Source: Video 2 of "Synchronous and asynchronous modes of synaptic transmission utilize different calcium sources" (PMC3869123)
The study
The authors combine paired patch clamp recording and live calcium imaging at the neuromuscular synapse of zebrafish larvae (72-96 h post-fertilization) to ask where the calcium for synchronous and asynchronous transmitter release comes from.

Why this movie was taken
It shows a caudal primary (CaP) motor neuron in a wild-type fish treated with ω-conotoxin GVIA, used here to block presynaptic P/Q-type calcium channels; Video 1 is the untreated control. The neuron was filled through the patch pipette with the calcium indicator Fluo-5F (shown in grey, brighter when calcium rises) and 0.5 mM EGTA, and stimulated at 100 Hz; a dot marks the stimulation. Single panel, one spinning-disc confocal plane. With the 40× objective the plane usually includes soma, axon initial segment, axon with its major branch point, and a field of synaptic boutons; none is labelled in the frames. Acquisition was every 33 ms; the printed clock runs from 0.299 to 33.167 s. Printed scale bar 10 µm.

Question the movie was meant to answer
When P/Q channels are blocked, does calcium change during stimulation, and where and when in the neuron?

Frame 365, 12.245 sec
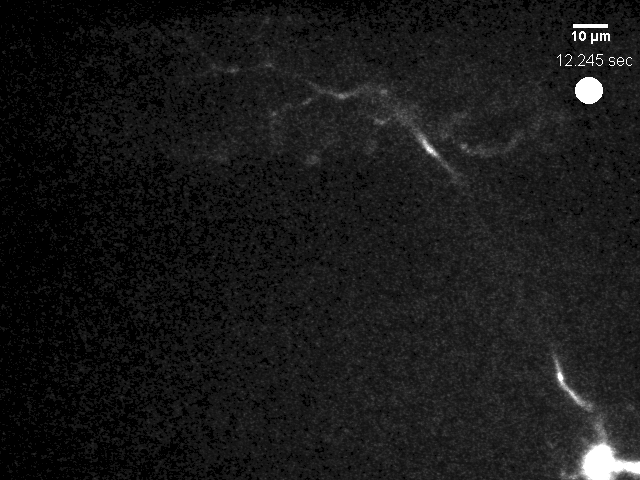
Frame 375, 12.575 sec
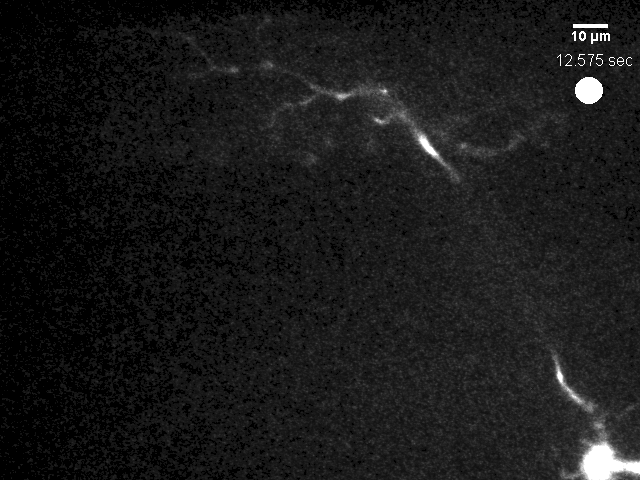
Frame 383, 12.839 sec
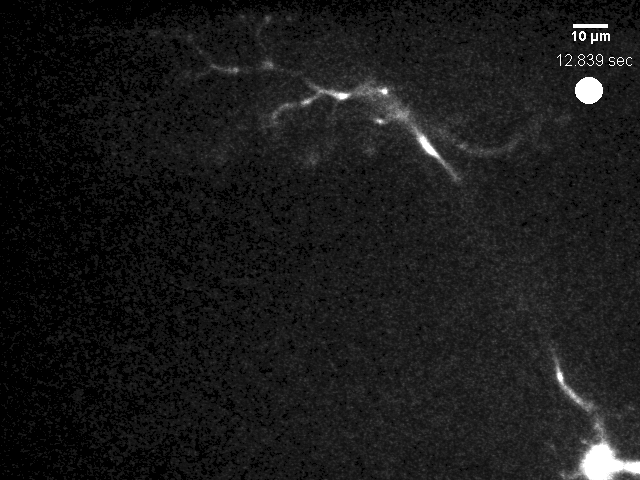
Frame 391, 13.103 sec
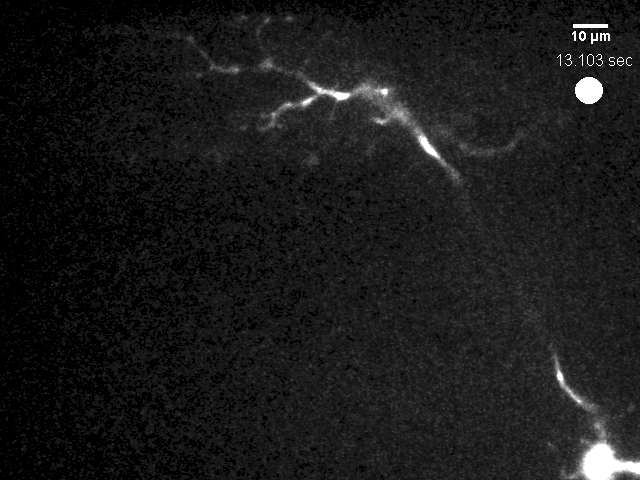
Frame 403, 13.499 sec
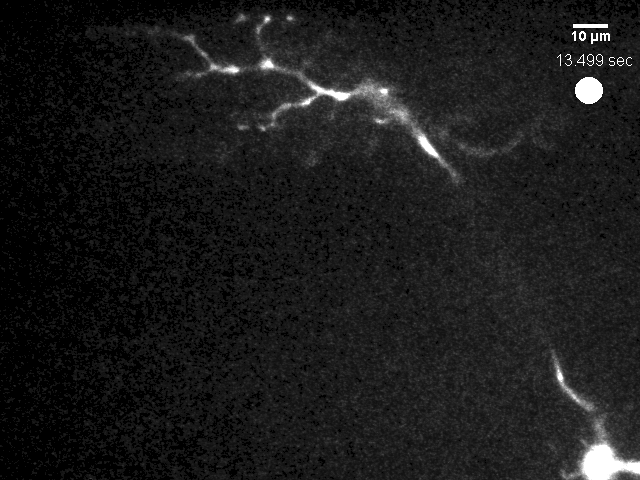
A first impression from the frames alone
Ordered outward calcium front through the arbor, seconds after spikes began. Seen: steep loading reaches the branch-point core, branch node, outlying node and farthest branch in order, between about 11.9 and 13.9 s, roughly 2-4 s into the train. The notes put its speed at about 40 µm/s rising to about 100 µm/s. Established: buffered calcium diffuses far too slowly for this, and spikes travel thousands of times faster. Inference: a regenerative relay carries it, through calcium-induced store release or channels opened in sequence. It would deliver late calcium to endings despite P/Q block.

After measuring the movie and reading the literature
Calcium wave travels outward along stimulated nerve branches
In one fish motor neuron whose main synaptic calcium channels were blocked, a steep calcium rise swept outward through the branches at about 75 micrometres per second, two to four seconds after stimulation began; the source paper already reports and plots this.

Three things are untested in this movie: whether the signal regenerates, what carries it, and true 3D speed. It shows one neuron and one train.

What is seen is clear. With P/Q channels blocked, the axon initial segment brightens first, then the branch-point core (half-rise 12.2 s), the branch node (12.8 s), the outlying node (13.2 s) and the farthest branch (13.6-13.7 s); stimulation began at 10.0 s. With every point normalised to its own baseline and peak, onset ranks with distance at 0.987 and gives 77 µm/s. Thresholds of 20, 50 and 80% give 72-76 µm/s. Peak brightness adds almost nothing once distance is included, drift is below half a pixel, and background barely changes. The first reader's order and timing are right.

Some measurements go the other way. At 5 and 10% of peak the order weakens and vanishes in the outer arbor, partly because some thick or bouton-like spots rise slightly as soon as stimulation starts. Baseline brightness also falls with distance. The shaft between initial segment and core is out of focus.

The control arbor shows no outward front, although its dim proximal axon appears delayed and its core lags the arbor. Under TTX, an outward front of 3.6 µm/s appears in Video 3; in Video 4 the arbor lights first and the soma end last, with no order inside the outer arbor. Thus the spikeless front is outward in one of two movies. These are about twenty times slower than the toxin wave and may differ in process.

A regenerative relay remains the best reading: the speed is too high for diffusion (established knowledge), and in the paper a distal signal peaks after the stimulus is cut and EGTA slows the wave. Sites igniting in turn without coupling remain possible. Store release, one of the reader's two carriers, is not supported: store and IP3-receptor blockers had no effect, and ryanodine-receptor blockers varied. Delivery of late calcium to endings is supported by the paper's paired recordings, not by this movie.

It is not new. Figure 5C,D is this movie; Figure 7 plots onset against distance in four fish, mean 74 µm/s, flat in control; Figure 11 names a regenerative wave; the abstract states the conclusion. A possible faster outer arbor depends on threshold and on projected lengths: a weak lead only.

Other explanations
Sites igniting in turn, each by its own slow accumulation without coupling. For: early stimulus-locked rise at some spots and a smooth distance gradient; poor order at low thresholds. Against: cut-off experiment. Video 4 reversal is weak evidence, since its outer arbor is unordered. Likelihood 0.13; a mixed form is compatible with the best explanation.
Spikes recruited progressively past branch points: for, nothing measured; against, control boutons load within 0.1-0.4 s at 100 Hz. Not tested in the toxin cell. Likelihood 0.04.
Passive calcium or dye diffusion: too slow (established knowledge). 0.01.
Thickness, dye level, focus or drift: regression, background strip and drift tests go against it. 0.02.
Store release as the carrier of the relay: a sub-case, not supported by pharmacology in the paper, not excluded.

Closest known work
PMC3869123, the source, opened: same movie, same finding, same mean speed (74 against 77 µm/s), same regenerative reading. It uses ROIs and 3D distance; I used a continuous 2D kymograph. Left as new: essentially nothing beyond a denser measurement.
PMC6045568, opened (velocity passages): simulated dendritic wave relayed by ryanodine receptors at about 1.06 µm/ms in one setup. Same class of relay; theoretical, dendritic and over ten times faster.
Other search hits were seen only as listings.

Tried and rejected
Brightness, drift, saturation, repeated frames and background change as causes of the order. Fine segment speeds of 44 to about 250 µm/s: odd/even halves agree only roughly (302 against 225 and 72 against 119 µm/s), so not claimed. Scale for Videos 3 and 4 was wrong in a check and was rerun in a check. Calling Video 4 an ordered boutons-to-soma wave: withdrawn for the outer arbor. Tracing through the out-of-focus shaft: not possible.

